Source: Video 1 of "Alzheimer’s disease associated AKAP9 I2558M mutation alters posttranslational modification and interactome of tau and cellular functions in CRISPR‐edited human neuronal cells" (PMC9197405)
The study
The authors use CRISPR to put the rare AKAP9 I2558M variant into SH-SY5Y human neuroblastoma cells that stably express P301L mutant tau, differentiate the cells into neuron-like cells, and compare them with AKAP9 wild-type (WT) cells for tau, its binding partners and cell functions.

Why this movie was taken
It is one of four conditions in a live oxidative stress assay (WT or I2558M, each with vehicle or the antioxidant N-acetyl cysteine, NAC). By its number this is WT with vehicle; the frames carry no genotype or treatment label. Differentiated cells had vehicle for 1 h, then CellROX Orange, a dye reporting reactive oxygen species, for 30 min, and were washed. Single panel from an IncuCyte live imager: grey is the transmitted-light image, yellow-orange presumably the dye. Images every 15 min for 1.5 h (printed clock 0 to 1 h 30 min). Scale bar 200 µm; field 0.88 x 0.65 mm.

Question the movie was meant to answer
Where is the oxidative stress signal in these cells, how strong is it, and does it change over 1.5 h?

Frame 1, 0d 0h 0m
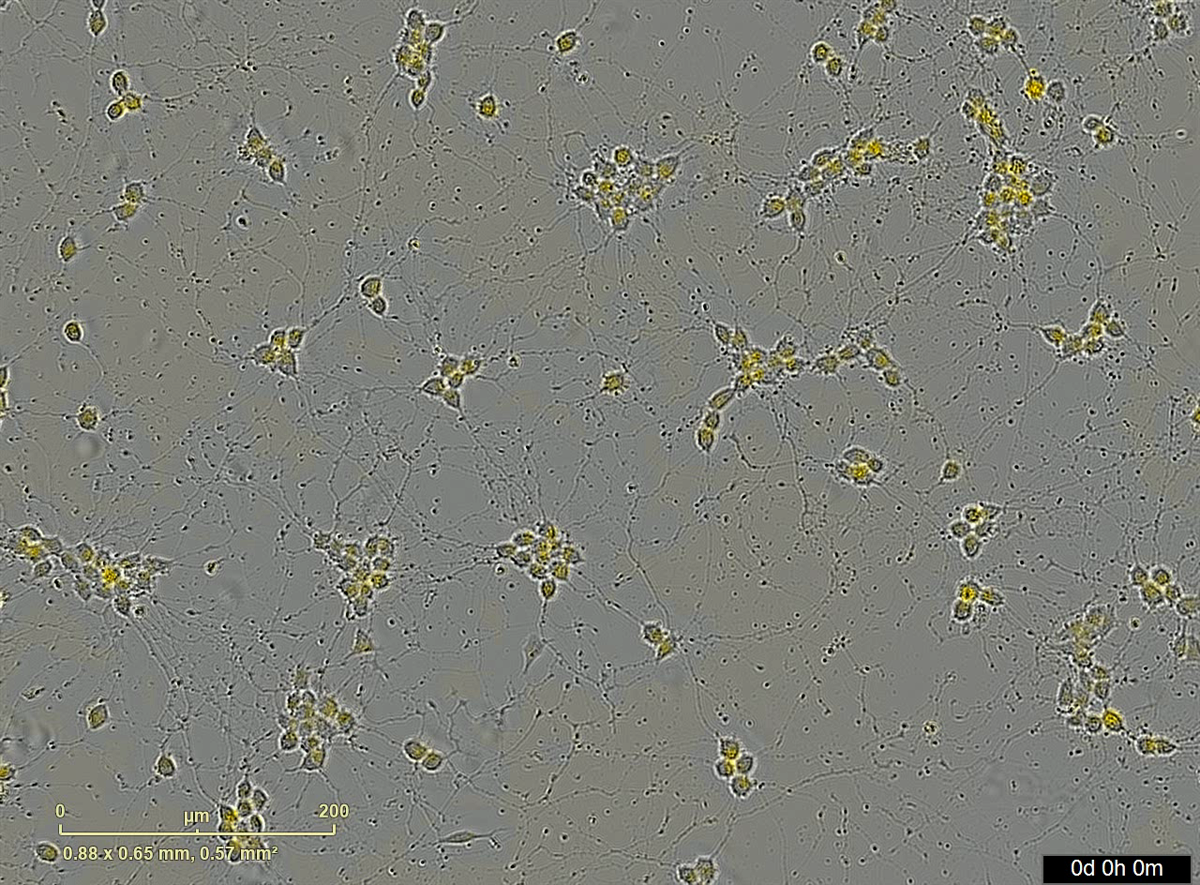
These SH-SY5Y cells have differentiated into a neuron-like network: cell bodies sit singly or in clusters of up to a dozen or more, and long, thin, often branched neurites run between them. The cells also carry P301L tau, a mutant that binds microtubules poorly and tends to aggregate. AKAP9, known from other work as a scaffold holding PKA and other signalling proteins at the Golgi and centrosome, is presumably wild-type here, making this the untreated baseline for judging the variant and NAC.

Living cells constantly make reactive oxygen species, largely as electrons leak from mitochondrial respiration, and antioxidants such as glutathione remove them. CellROX Orange fluoresces once oxidised, so its signal reflects oxidation accumulated since loading rather than an instantaneous ROS level.

At time zero the cells already show oxidation, concentrated in the cell bodies, where most of the cytoplasm and probably most mitochondria lie. Levels differ between neighbours: most bodies are modestly labelled, while a few, including a rounded cell beside a dim partner, are much brighter and may be more stressed, though rounding also thickens the light path. Neurites show little signal above background, perhaps because they hold too little dye to detect. Many look beaded, which could mean varicosities or early degeneration; the scattered dark specks are probably partly debris.

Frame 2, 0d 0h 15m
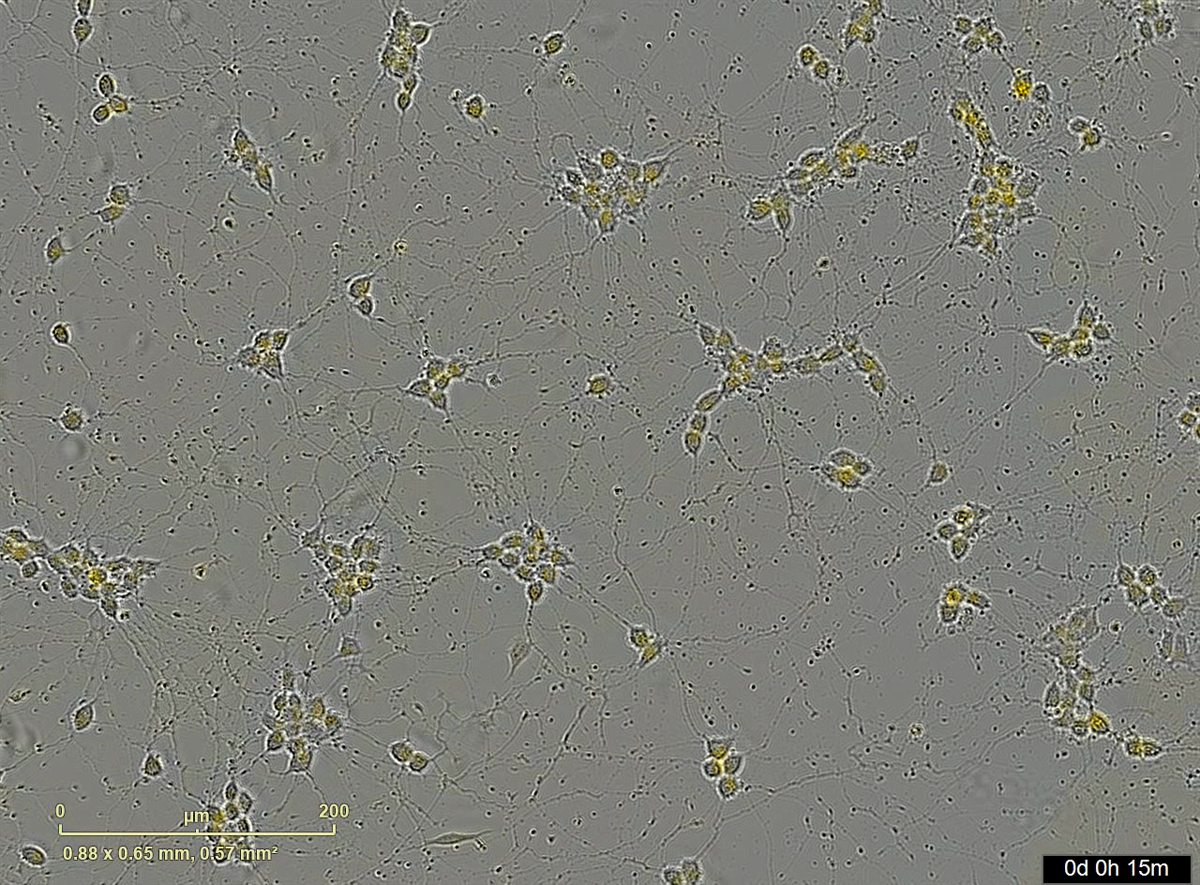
Far from mounting oxidation, the cells lose about a quarter of their CellROX signal in these first 15 minutes. The fall affects nearly every cell body, modest and bright alike. Totals over whole cell groups fall as much as peak brightness, so cell flattening, which would only spread the dye, is not enough to explain it. The outlines are about as crisp as before and the haze between cells has not thinned, so a focus change or uniformly dimmer image is also unlikely. Oxidised dye accumulates and does not normally revert, so the drop need not mean that the cells make fewer oxidants or have repaired damage: after the wash they are probably leaking or exporting dye, with some bleaching possible.

The ranking among neighbours largely persists. The rounded cell loses less than most at its peak and remains far brighter than its attached partner, and the brightest bodies within clusters are mostly the same ones. These differences therefore probably reflect lasting differences in dye uptake or oxidative load rather than momentary bursts. Clusters and their main neurite connections also persist, and I see no clear neurite retraction or new cell rounding that would suggest acute toxicity.

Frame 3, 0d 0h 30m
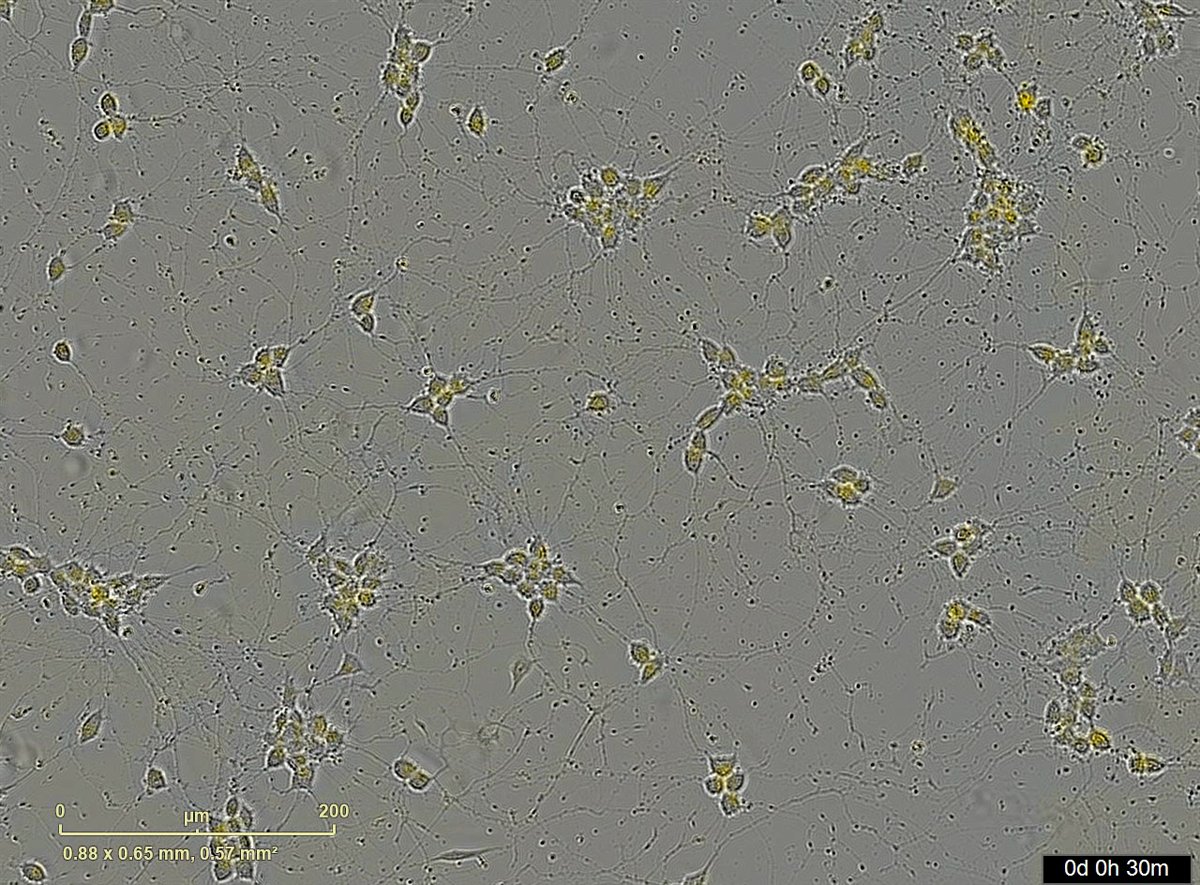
The cells are holding a lower but steady CellROX level rather than building toward a burst. Label remains in the cell bodies. Many, including isolated cells, have gained a little since 15 minutes, but the total is still only a little over three quarters of its starting value, so most of the early loss has persisted. A fast fall followed by a level stretch fits an early loss of poorly retained dye after the wash better than steady bleaching, which should have taken another share by now. The level signal also fits slow oxidation balanced by further dye loss, and it can't separate those terms.

The rounded cell is still the brightest, and its labelled area has barely changed since 15 minutes, so I see no progressive shrinkage. It has instead shifted a few micrometres past its partner and the nearby specks, so this stressed-looking cell can still move or is being pulled by its neurite. Elsewhere, one isolated cell has gone from oval to a more tapered spindle, probably ordinary shape remodelling. The clusters and main neurite bundles persist, so this oxidation level brings no visible network collapse.

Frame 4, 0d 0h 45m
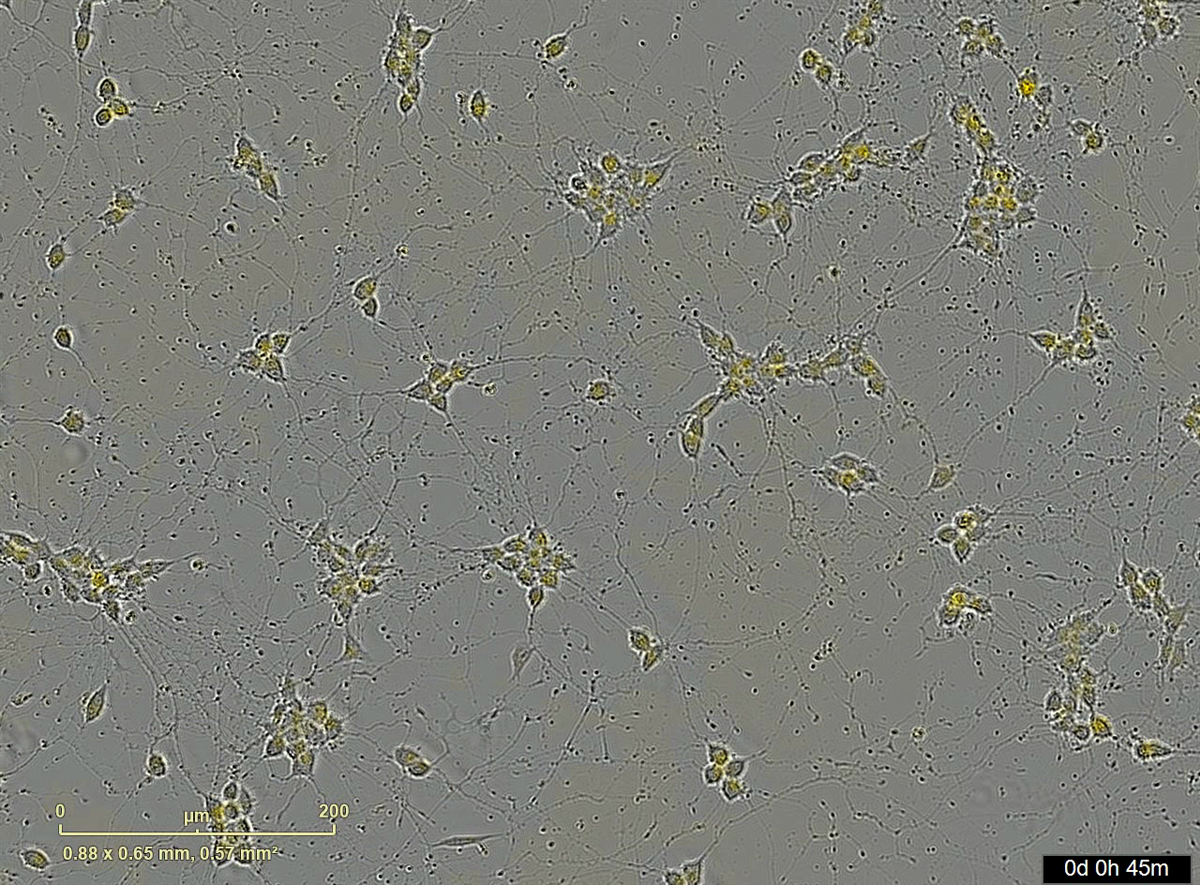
The cells still show no net build-up of oxidation. CellROX stays in the cell bodies and totals the same as at 30 minutes, still a little over three quarters of the starting signal. Individual bodies go up or down by small amounts, and cell-free areas carry an uneven haze, so small brightness differences between cells say little about ROS.

The differences between neighbours are more informative. The rounded cell remains by far the brightest after 45 minutes, close to its starting peak, whereas one body in the large left-hand cluster still outshines its neighbours but has lost about a third of its peak. Bright cells therefore do not all keep their label equally well. A brief burst could leave such a mark, because oxidised dye persists, so this shows a lasting difference in accumulated signal, not necessarily continuing high ROS production. The rounded cell shows no marked further shrinkage or fragmentation, which weakens the idea that it is dying.

Two touching cells near the bottom of the field now look less separate as they press together and begin to change position; two bodies can still be made out, so this is not fusion. Main neurite bundles still link the clusters, so the network tolerates this oxidation so far.

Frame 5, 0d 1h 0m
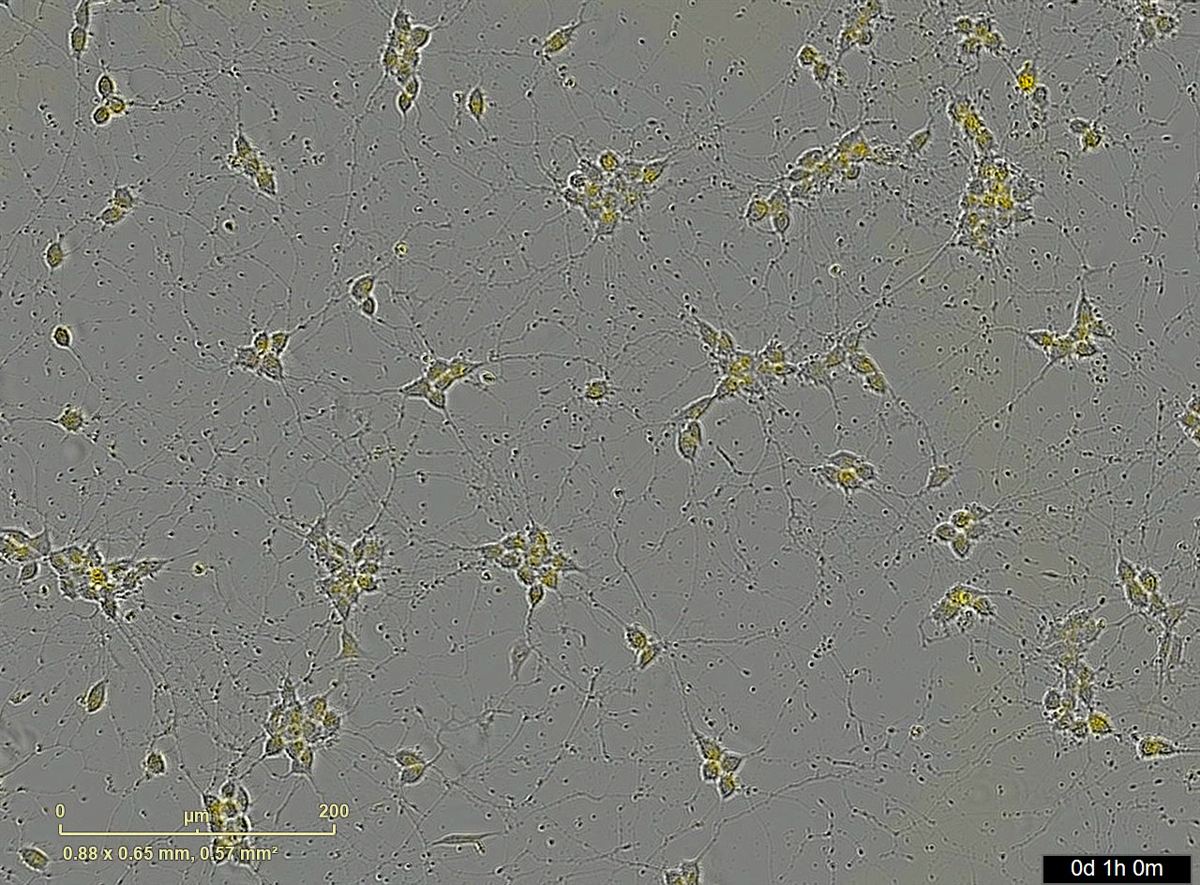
The cells remain on the plateau reached after the first 15 minutes, with about three quarters of their starting CellROX signal. The haze in cell-free areas has thinned over much of the field while the cell-body signal barely moves. The cell-body signal therefore does not simply follow that background, though this doesn't exclude slow dye loss offsetting new oxidation. The rounded cell and one at the edge of the lower right-hand cluster are still among the brightest, with no sign of high oxidation spreading to their neighbours.

The cells are also still adjusting their shape. In the small four-cell group near the bottom, the upper body now tapers toward its neurite, and an isolated cell at the top has lengthened to about 35 µm and drawn out toward its neurite. Both probably reflect cytoskeletal remodelling and neurite tension. The rounded cell has moved nearly 10 µm since the start and its partner now lies more beneath than beside it, so the pair is rearranging. Below the touching pair near the bottom, one fine neurite branch has shortened to a dark stub while the pair swings round. This is local branch retraction, probably ordinary turnover. The main neurite bundles persist, so I see no acute toxicity.

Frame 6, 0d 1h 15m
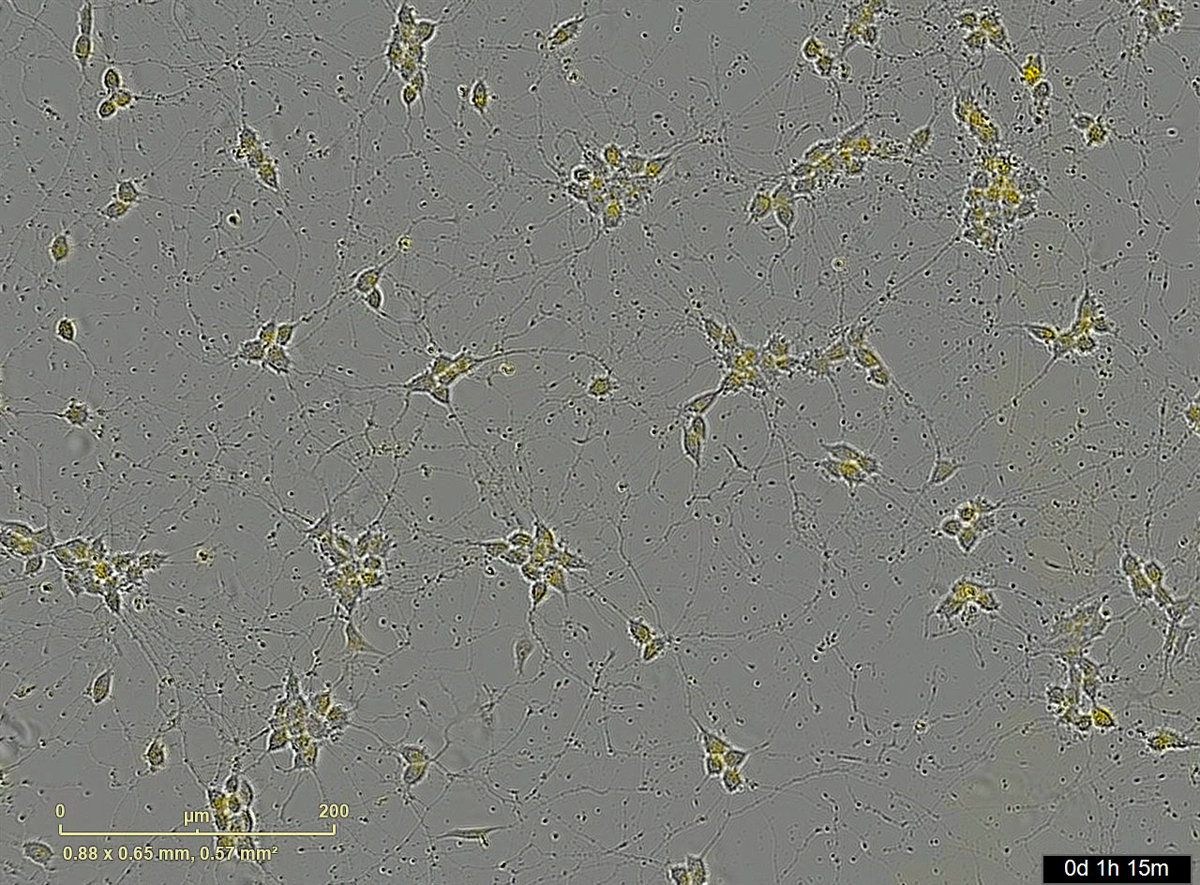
The cells lose a little more CellROX signal, now about 71% of the start against 76% at 1 h. The label remains confined mainly to cell bodies, and about three quarters of the cells fall, including the conspicuous body in the large left-hand cluster. The transmitted-light outlines are at least as crisp as before, so defocus is unlikely to explain this. Oxidised dye doesn't normally revert, so it need not mean antioxidant recovery; dye loss or bleaching is more likely. The bright body at the edge of the lower right-hand cluster and the rounded cell hold their signal, so the loss isn't uniform, perhaps because some cells retain the dye better or keep oxidising more.

The rounded cell has changed little in labelled size since 1 h, while its partner now sits beneath it, so the pair has rearranged without either cell breaking up. The isolated cell at the top keeps the length it gained, and the four-cell group keeps its tapered bodies, so these shape changes are sustained. The fine branch below the touching pair has almost gone, while the lower of the two bodies stretches toward its base. Main neurites still link the clusters, with no visible acute toxicity.

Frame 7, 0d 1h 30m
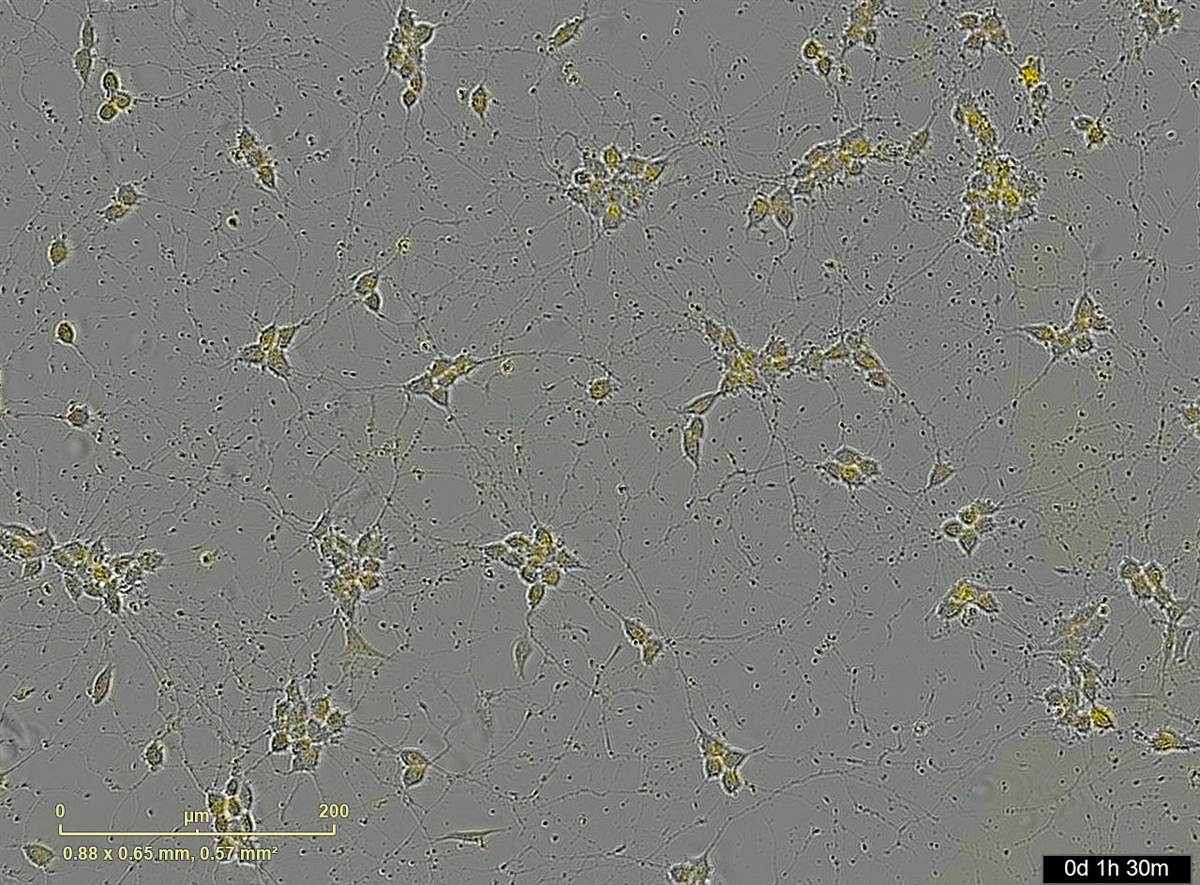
The cells end the 1.5 h with about 70% of their starting CellROX signal and no late burst. CellROX still sits mainly in the cell bodies. The decline at 1 h 15 min has neither reversed nor clearly deepened, so it was a real small loss rather than frame-to-frame variation. Most of the total loss came in the first 15 minutes. The cells could be adding little new oxidised dye, or adding it more slowly than they lose it, and the signal alone cannot tell these apart.

The rounded cell and the body at the edge of the lower right-hand cluster remain among the most strongly labelled, but some bodies that began bright have lost almost half their peak, so dye load or oxidative history sets the ranking only in part. The rounded cell now has an angular, less clearly bounded outline. Membrane blebbing or cortical contraction is possible, but it has shifted about 10 µm in all with its peak label unchanged, so I wouldn't call it dying. Neurite links persist, without visible network-wide toxicity.

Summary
These differentiated, P301L tau-expressing SH-SY5Y cells form clusters linked by thin neurites. Their metabolism produces reactive oxygen species, antioxidants remove them, and CellROX keeps a persistent record of oxidation since loading. At 0 h the cell bodies are already labelled, mostly modestly, with a few much brighter. Nearly all cells lose about a quarter of this signal by 15 min. It then stays level to 1 h, slips slightly at 1 h 15 min and ends at about 70% of its start, with no burst. Early loss of dye after the wash, then slow oxidation roughly offset by further loss, would fit, but the movie does not measure either.

The rounded cell and the body at the edge of the lower right-hand cluster stay among the brightest. Others, including the conspicuous body in the large left-hand cluster, lose 40% or more of their peak, so the ranking holds only partly. Many bodies become more tapered, the rounded cell moves about 10 µm past its partner, and one fine neurite branch retracts. Main neurite bundles persist and no widespread acute toxicity appears.

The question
The movie answers this partly. Location is the clearest part: in every frame the CellROX signal lies mainly in cell bodies, with little detectable in neurites, though thin processes may hold too little dye to show and the organelle can't be identified. Strength is only relative: most bodies are modest and a few bright, with no intensity scale or ROS-free reference. Over time, the signal falls by about 30%, most of it between 0 and 15 min, with no sustained rise at any stage.

The paper's other three movies also end lower, by about a quarter to 40%, with and without NAC, so a decline is not special to this condition and probably includes dye loss or bleaching. The WT cells with NAC even appear brighter than these at 0 h, but that is one field each with unknown display scaling. In A549 lung cancer cells, 1 h of NAC lowered CellROX Orange only to about 0.7 of control (PMC8945565), a change as small as the drift here. How much signal is ROS-dependent, and whether AKAP9 matters, therefore needs raw intensities from many matched fields.

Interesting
First, neighbouring cells differ strongly in CellROX, as with the rounded cell and its partner. This could reflect oxidative history, tau load, dye uptake or cell thickness. I'm confident of the difference, not its cause. A ROS-insensitive loading dye, a ratiometric redox sensor and tau staining of the same cells could separate these.

Second, several bodies change from rounded at 0 h to tapered by 1 h to 1 h 15 min, including isolated cells near the top and the small four-cell group near the bottom. They may be re-spreading after the wash. Flattening could lower peak brightness, but it doesn't easily explain the equal fall in signal summed over whole cell groups. I'm sure of the change in these cells and less sure how general it is; mock-washed cells with a volume dye would test it.

Third, a few small round bodies on or near neurites carry label. One does so from the start, while another, which wanders beside a neurite, becomes clearly labelled only at 1 h 15 min. They could be oxidised varicosities, cell fragments or labelled debris, and the signal is weak, so confidence is low. High-resolution imaging with mitochondrial, tubulin and death markers would help.

